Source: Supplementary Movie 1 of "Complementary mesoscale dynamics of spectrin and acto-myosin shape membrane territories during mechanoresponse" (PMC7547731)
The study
The authors examine how βII-spectrin, a protein of the membrane skeleton, is arranged and moves relative to actin and the plasma membrane when mammalian cells change shape or are mechanically challenged.

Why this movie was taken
Suspended mouse embryonic fibroblasts were put on fibronectin-coated glass and filmed live by TIRF microscopy (signal near the glass) as they spread. Cells express GFP-βII-spectrin and RFP-actin. Top half: untreated cell; bottom half: cell in blebbistatin (myosin-II inhibitor, 50 µM). In each half, small panels show spectrin and actin alone (inverted grey, darker is more signal), DIC, and "cell edge" (actin in magenta with the computed outline in red; a blue inner line seen later probably marks the inner limit of the analysed edge belt). Large panel: merge, spectrin green, actin magenta. Filming started after the cell engaged the glass. Printed clocks differ: 0 to 637 s untreated (about 7 s per frame), 0 to 455 s blebbistatin (about 5 s per frame). Scale bar 20 µm.

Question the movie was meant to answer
How are spectrin and actin distributed at the edge and under the body of a spreading cell over time, and does blocking myosin II alter this?

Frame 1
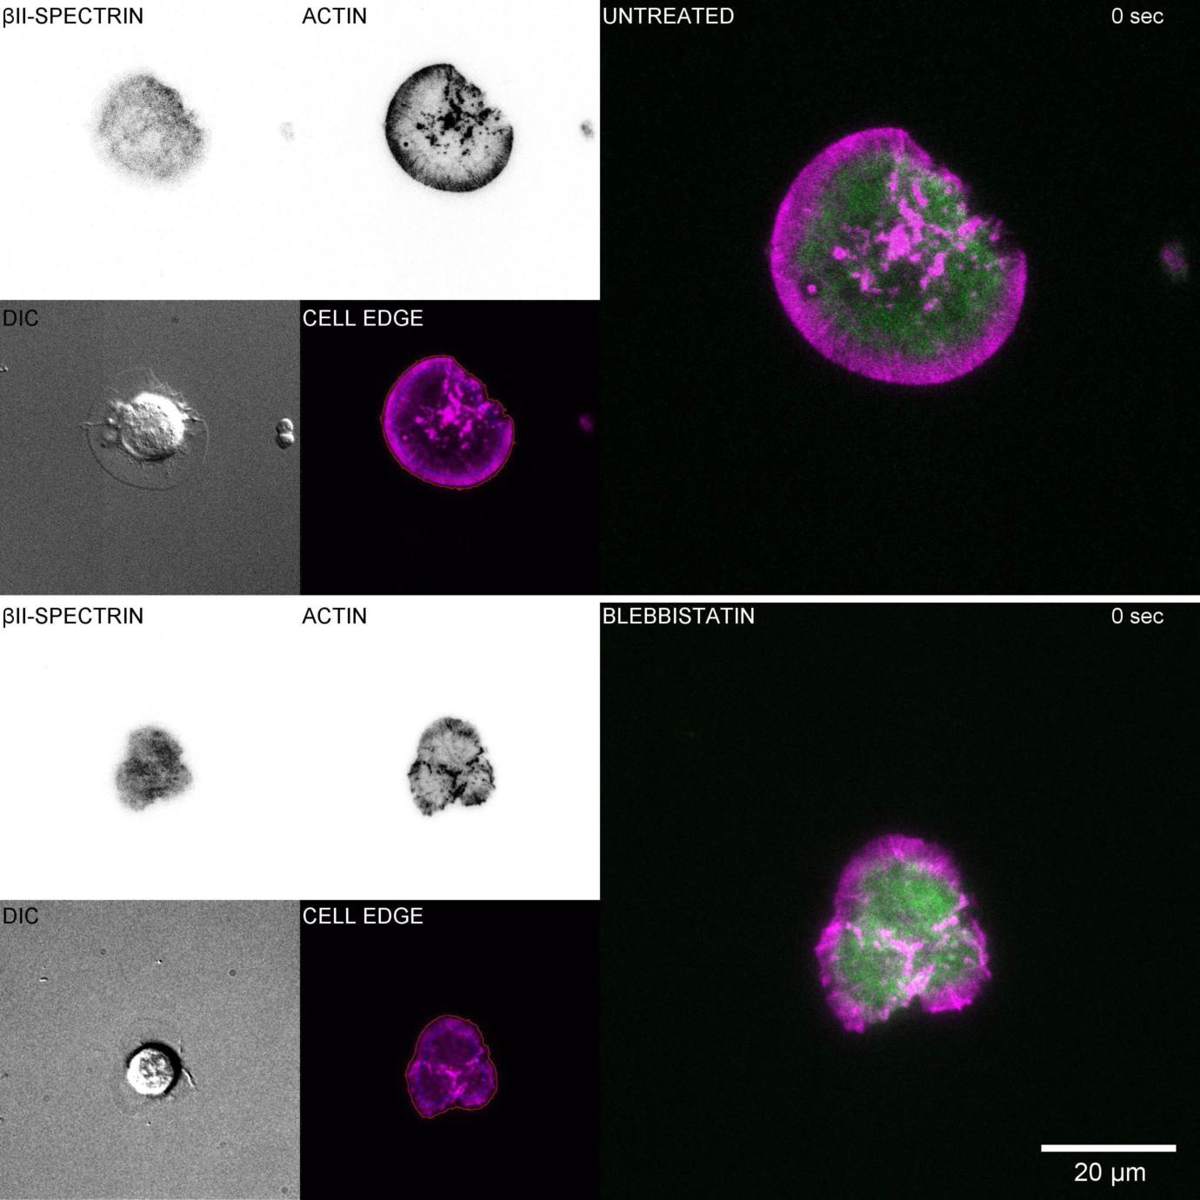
A fibroblast settling on fibronectin binds it through integrins and spreads by polymerising branched actin against its edge membrane, pushing out a thin lamellipodium. Myosin II pulls on actin further back, driving retrograde flow and bundling filaments. βII-spectrin, paired with α-spectrin, forms flexible tetramers that crosslink short actin filaments and tie them to the membrane. The experiment asks whether this skeleton follows the advancing edge or stays behind it, and whether its placement needs myosin contractility.

Both cells are already attached and spreading. The untreated cell, about 38 µm across, has built a nearly continuous actin-rich lamellipodium with fine radial texture, interrupted by a ragged notch where protrusion is probably stalled or not yet started; DIC shows the still-rounded body above this thin skirt. Spectrin fills the basal cortex inside the belt but is sparse within it, although actin there is close enough to the glass to be detected, so the two networks are already zoned. Central actin clumps may be adhesive or folded ventral cortex.

The blebbistatin cell is smaller and three-lobed, with actin seams between spectrin-rich lobes, perhaps separate contacts that are merging. It too has spectrin-poor, actin-rich margins, but it may simply be at an earlier stage, so its size and shape cannot yet be credited to the drug.

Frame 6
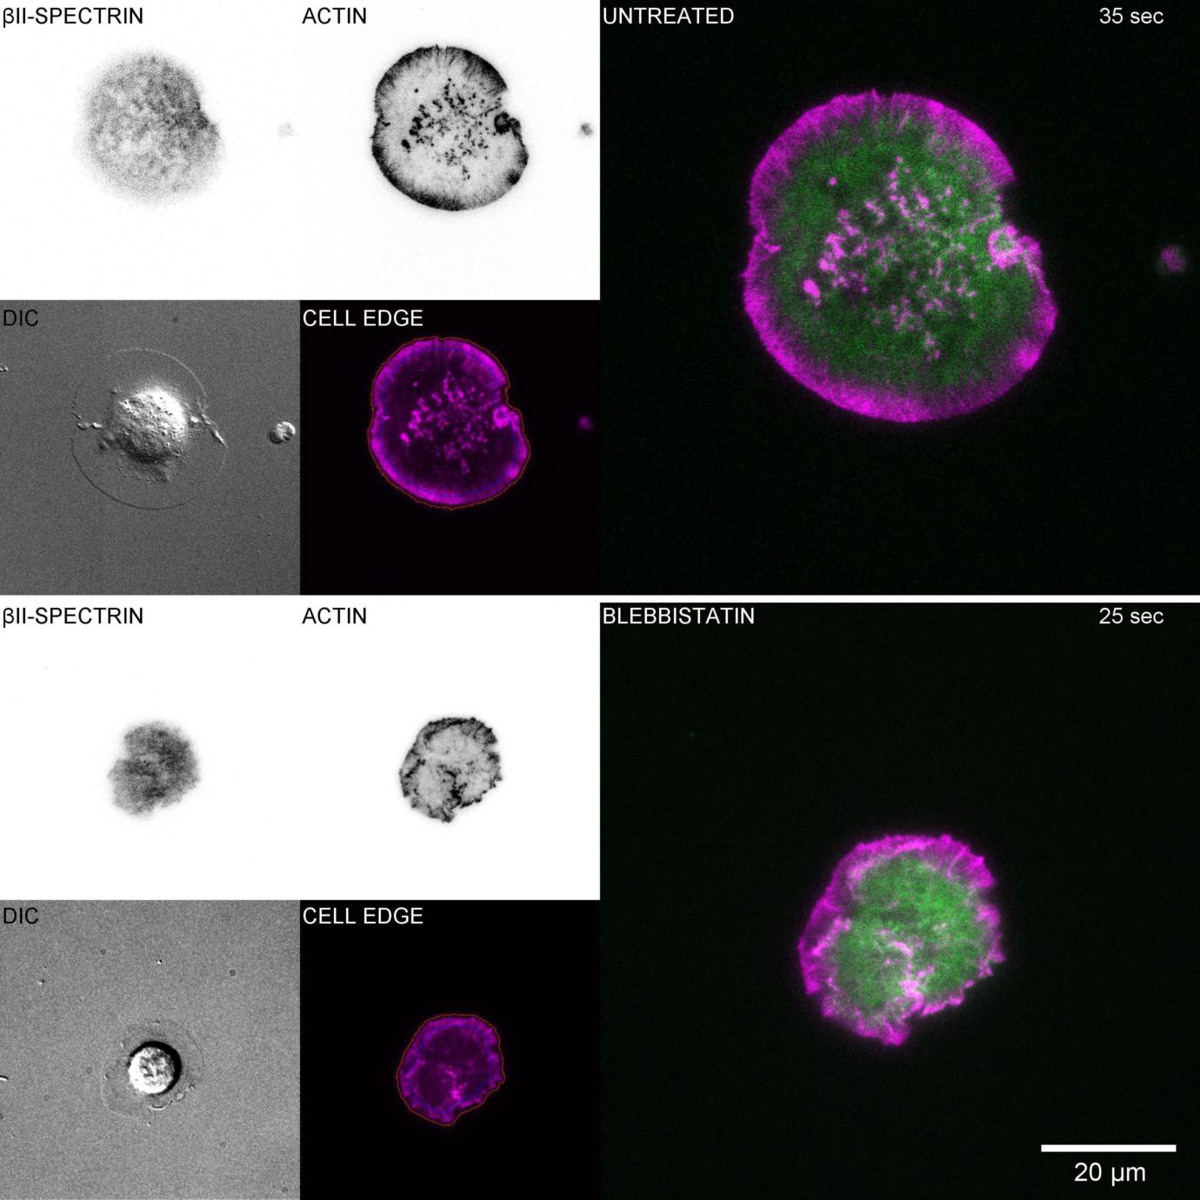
The untreated cell is in fast, nearly isotropic spreading: actin polymerisation drives its edge out about 4 to 6 µm per side in 35 s, roughly 0.15 µm/s. The spectrin zone expands almost in step, from about 32 to 43 µm across, yet remains excluded from the actin belt. Spectrin therefore probably joins the cortex as the network matures behind the front, though TIRF cannot separate recruitment from cortex settling onto the glass. Lamellipodium fills much of the ragged margin, while notches persist on opposite sides, perhaps where the strands seen in DIC impede protrusion. The central actin clumps thin into scattered puncta, consistent with ventral folds flattening.

The blebbistatin cell rounds to about 31 µm as its lobes join and most seams fade, supporting the merging-contacts idea. Actin bridges the left cleft first, while spectrin still shows an indentation there. Protrusion and this zoning thus persist under the drug, but the cell's irregular edge may reflect its starting shape.

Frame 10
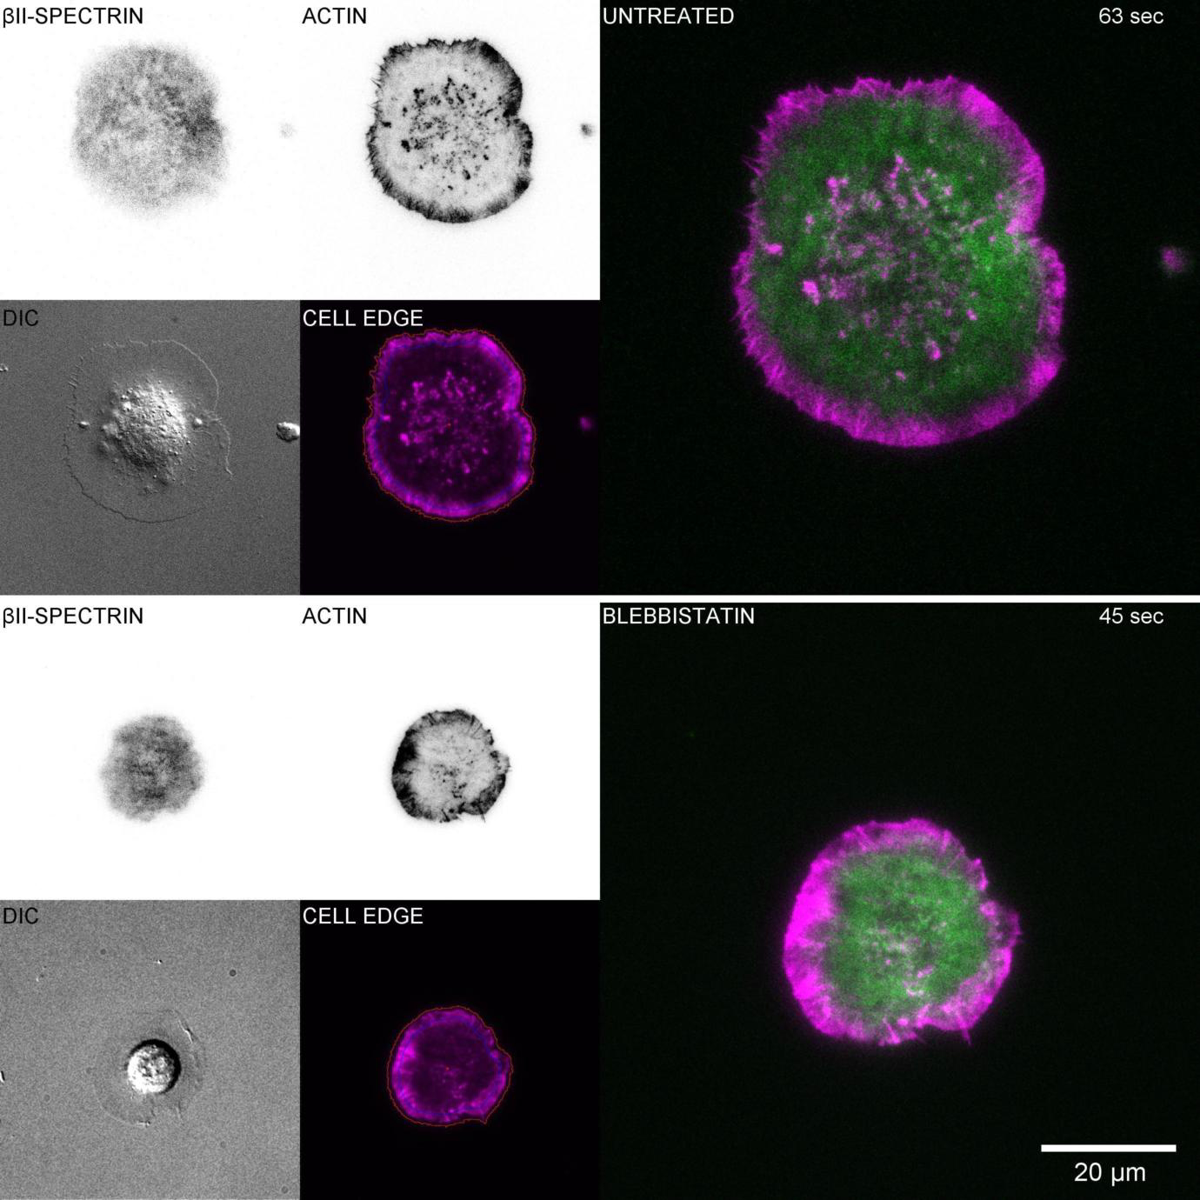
The untreated fibroblast is losing its even, isotropic advance as area growth falls from about 21 to 16 µm²/s. Its flanks gain only about 1 to 2 µm each in 28 s, while the lower pole gains nearly 4 µm and the two shoulders about 4 to 5 µm, close to the earlier rate. Its once smooth margin becomes serrated with short actin spikes, probably filaments bundling where protrusion falters locally. In other fibroblasts, rising membrane tension can end fast spreading, but tension is not measured here. βII-spectrin keeps expanding, to about 47 µm across, so where the edge slows the spectrin-poor belt narrows, as if the cortex were catching up. The lobes beside the main notch close in and its actin ring disappears, leaving a narrow cleft with spectrin enriched just inside.

The blebbistatin cell widens from about 30 to 35 µm in 20 s and closes its left cleft with a broad, dense lamellipodium. Spectrin then also loses its indentation, supporting actin leading and spectrin following. Radial actin spikes appear here too, so they probably do not require full myosin II activity.

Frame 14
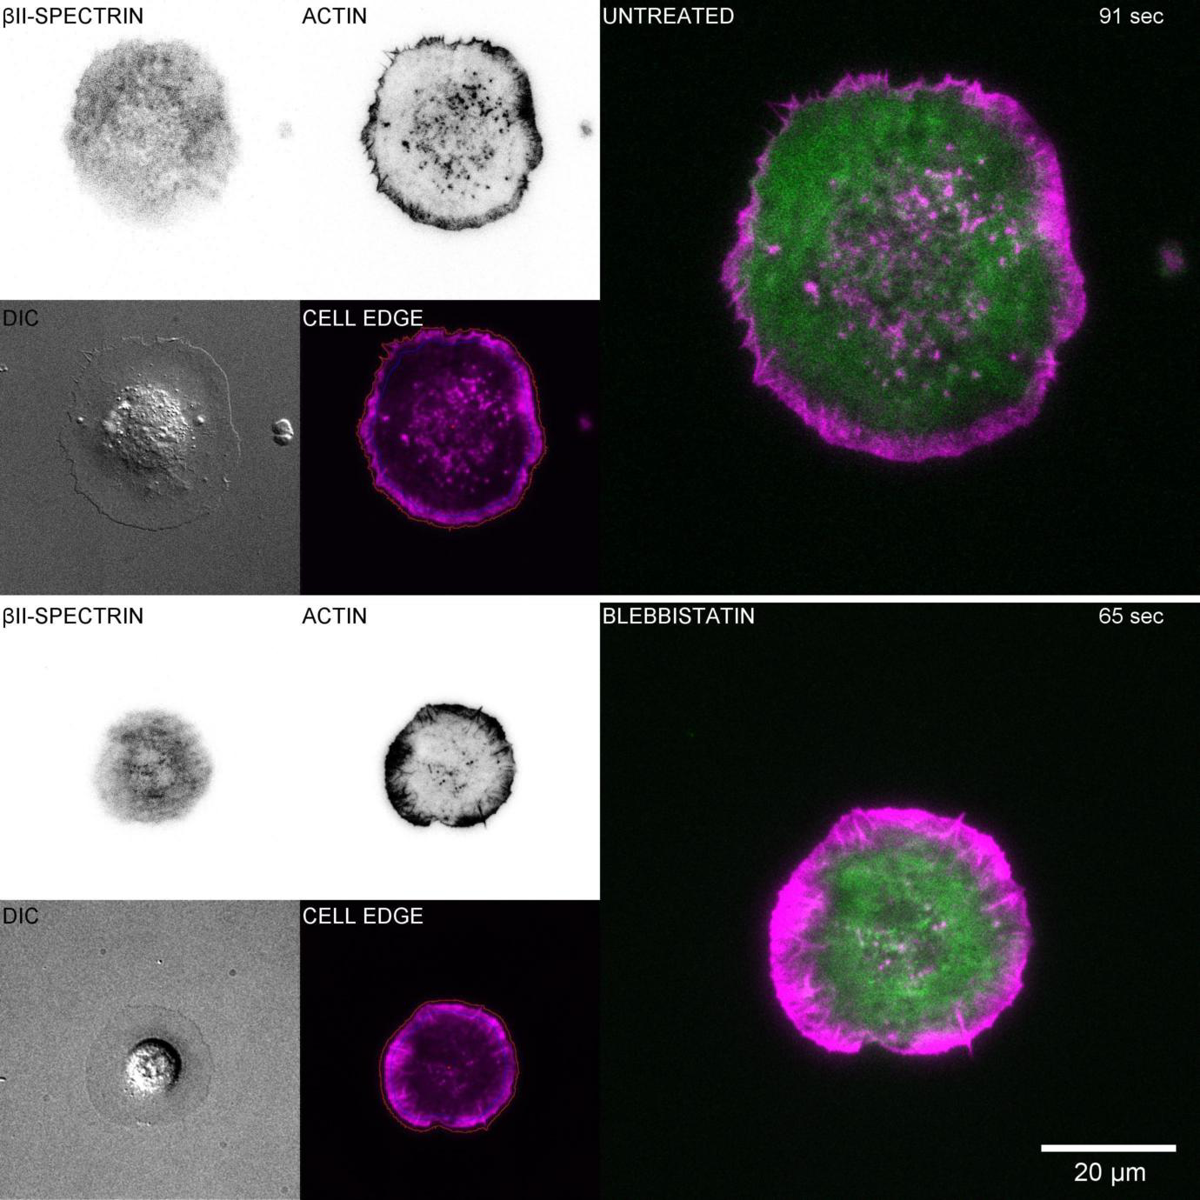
The untreated fibroblast now places about half of its new area in and beside its former notch. The notch fills steadily over 28 s, with the margin there advancing about 7 µm behind a thick actin band, while the adjoining flank gains about 3 µm and the lower pole a further 2 to 3 µm. The pole beside the upper shoulder barely moves and the shoulder draws back slightly. A rise in tension across the whole membrane should slow all sectors, so this weakens tension as the sole cause of the earlier slowing; local actin assembly or adhesion probably matters too. Along the stalled shoulder the lamellipodium shrinks to a thin, spiky fringe and βII-spectrin lies almost at the edge. In the filled notch it stays behind the actin. Spectrin exclusion thus seems to depend on active protrusion rather than a fixed boundary.

The blebbistatin cell closes its right cleft within 10 s, then grows more evenly to about 39 to 41 µm across. Its broad actin belt brightens and keeps its radial spikes, while spectrin expands behind it. A small new indentation shows that protrusion can still fail locally. Its wider belt could reflect myosin inhibition or simply an earlier stage.

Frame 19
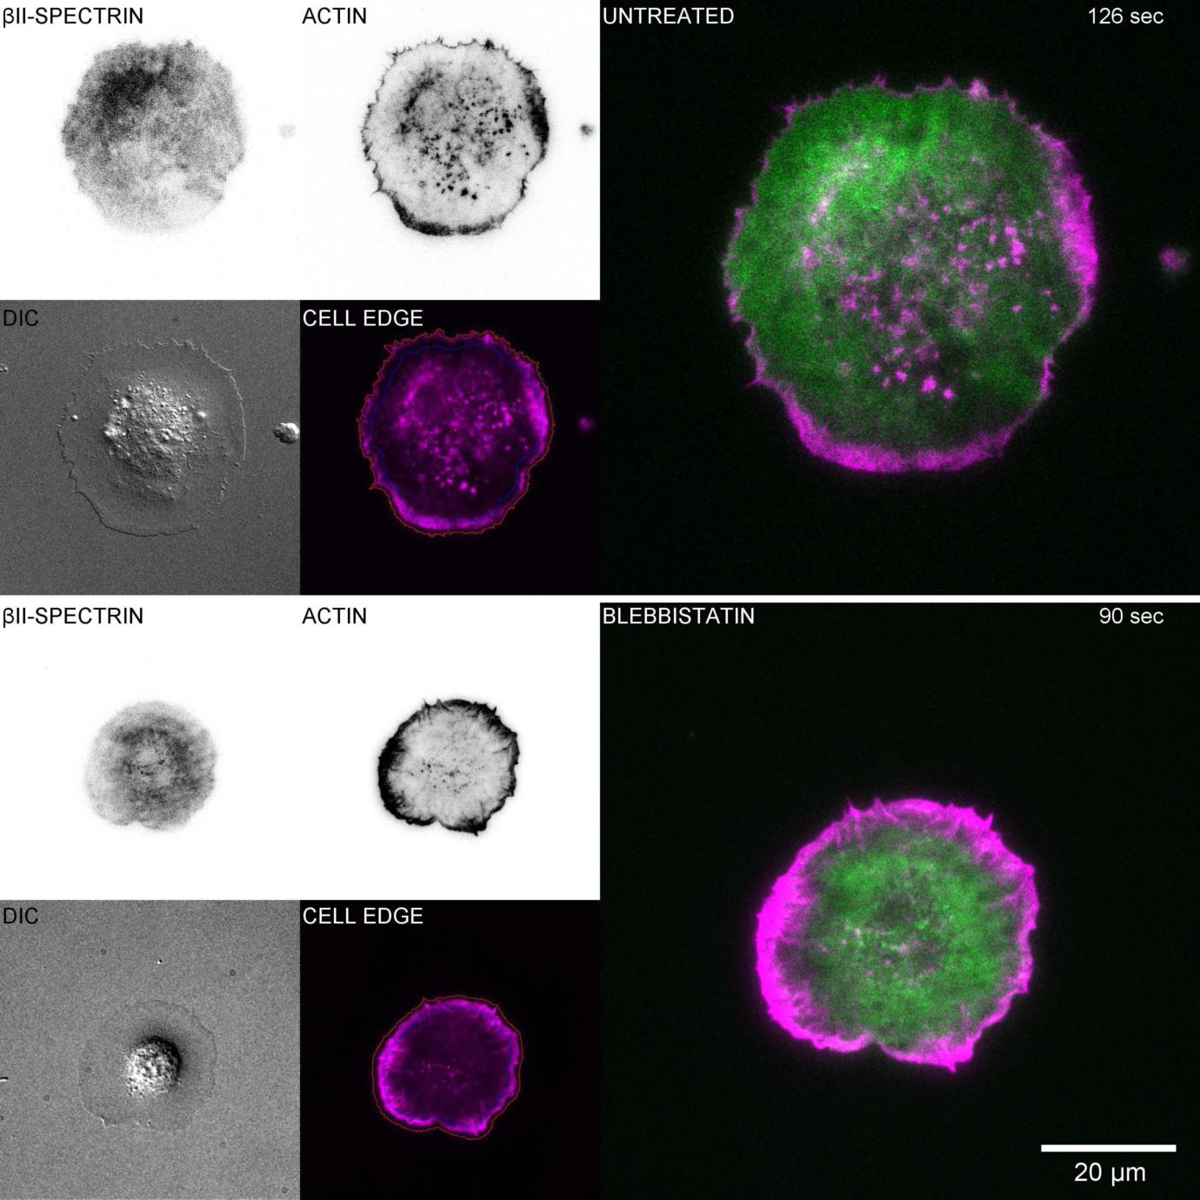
The untreated fibroblast spreads more slowly, about 3.5 µm² per second against 8 before, and confines its advance to two sectors. In 35 s the actin-rich flank and the lower pole still gain about 2 to 4 µm, while the upper shoulder draws back about 1 µm and the other flank hardly moves. Thick lamellipodial actin survives only where the edge still advances; elsewhere it has dwindled to a thin, spiky rim with βII-spectrin close behind, further linking exclusion to protrusion. Several micrometres inside the stalled shoulder, spectrin brightens progressively, joined from about 112 s by an arc of diffuse actin. Myosin may be starting to condense the cortex there, as at the onset of contraction in other spreading fibroblasts, but cortex settling closer to the glass would brighten both signals too. The remaining actin puncta become coarser toward the lower pole.

The blebbistatin cell still widens, to about 42 to 44 µm, but more slowly. Its belt thins and serrates on one flank and stays broad on the other, so protrusion can falter locally in the drug. This favours stage, at least partly, over drug as the reason for its earlier wide belt. No comparable inner arc appears, though it may be too early.

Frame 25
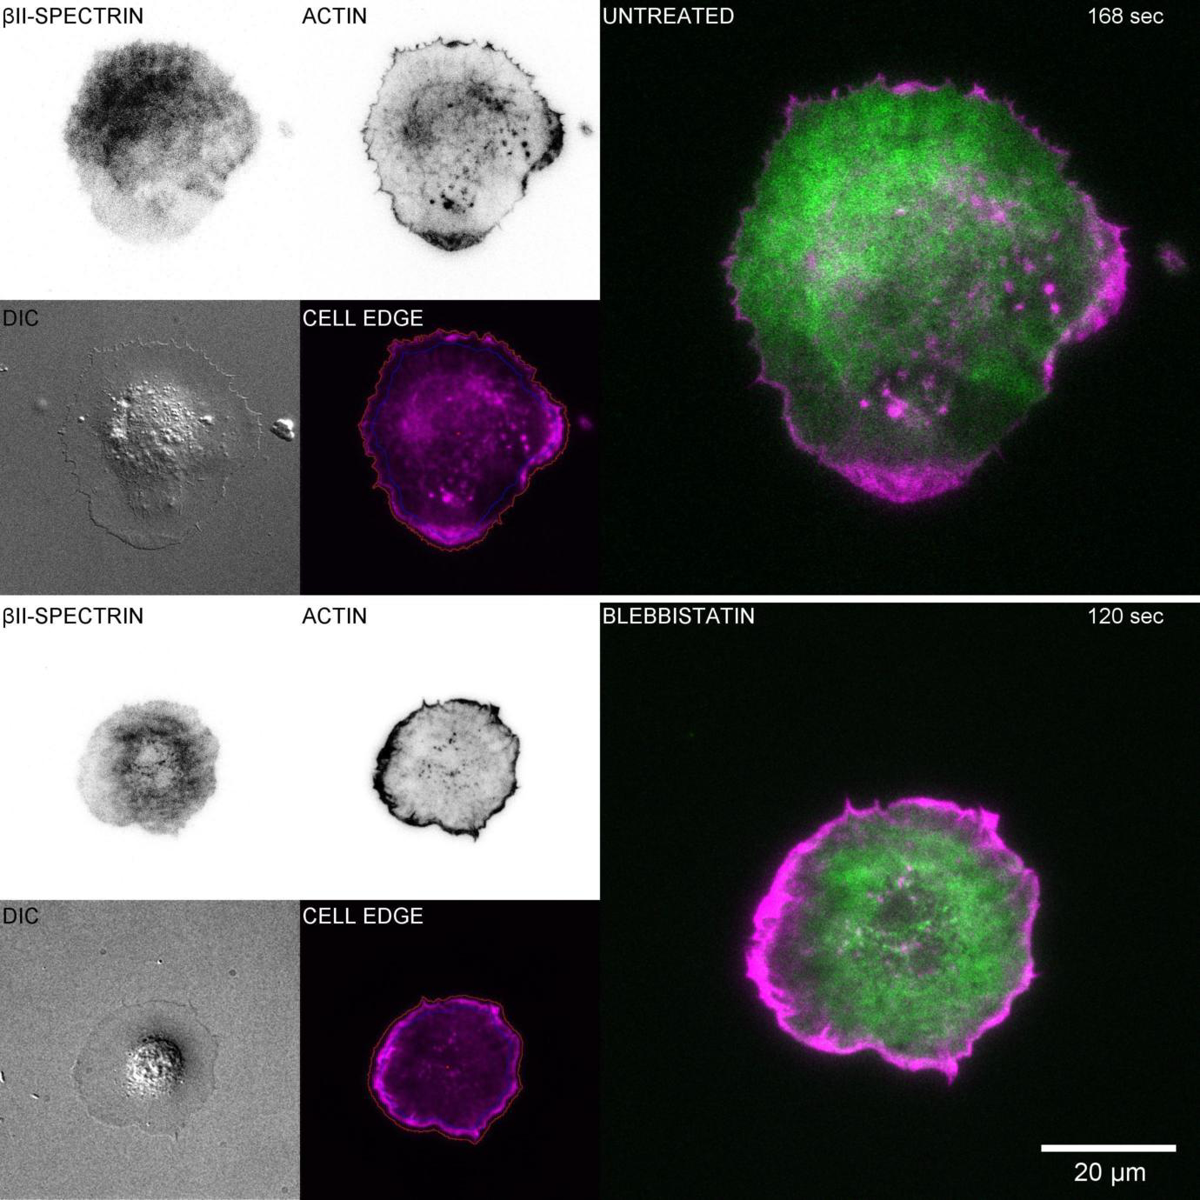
The untreated fibroblast commits to protrusion in two lobes, continuing in the same two sectors that stayed active as the rest slowed. Over 42 s the lower pole and actin-rich flank each push out about 4 to 5 µm behind thick lamellipodia. The margins beside them stay put or become concave, and the spiky shoulder holds its outline, so actin assembly is probably concentrating where the edge can still advance. DIC shows granular cytoplasm extending toward the lower pole, and the remaining actin puncta there begin to shift the same way as central ones vanish.

βII-spectrin brightens across the stalled half right to its rim, by about a quarter under the cell body, where actin rises only about 5%. Settling of the cortex onto the glass should lift both, so spectrin is probably accumulating there. The lower lobe stays spectrin-poor even behind its actin belt, suggesting a lag in cortex maturation. The earlier arc blurs into this broad zone, weakening the idea of local myosin condensation.

The blebbistatin cell barely widens, to about 44 to 46 µm. Its belt thins and its indentation becomes shallower, but it forms no comparable lobes; its clock is earlier, so a drug effect remains uncertain.

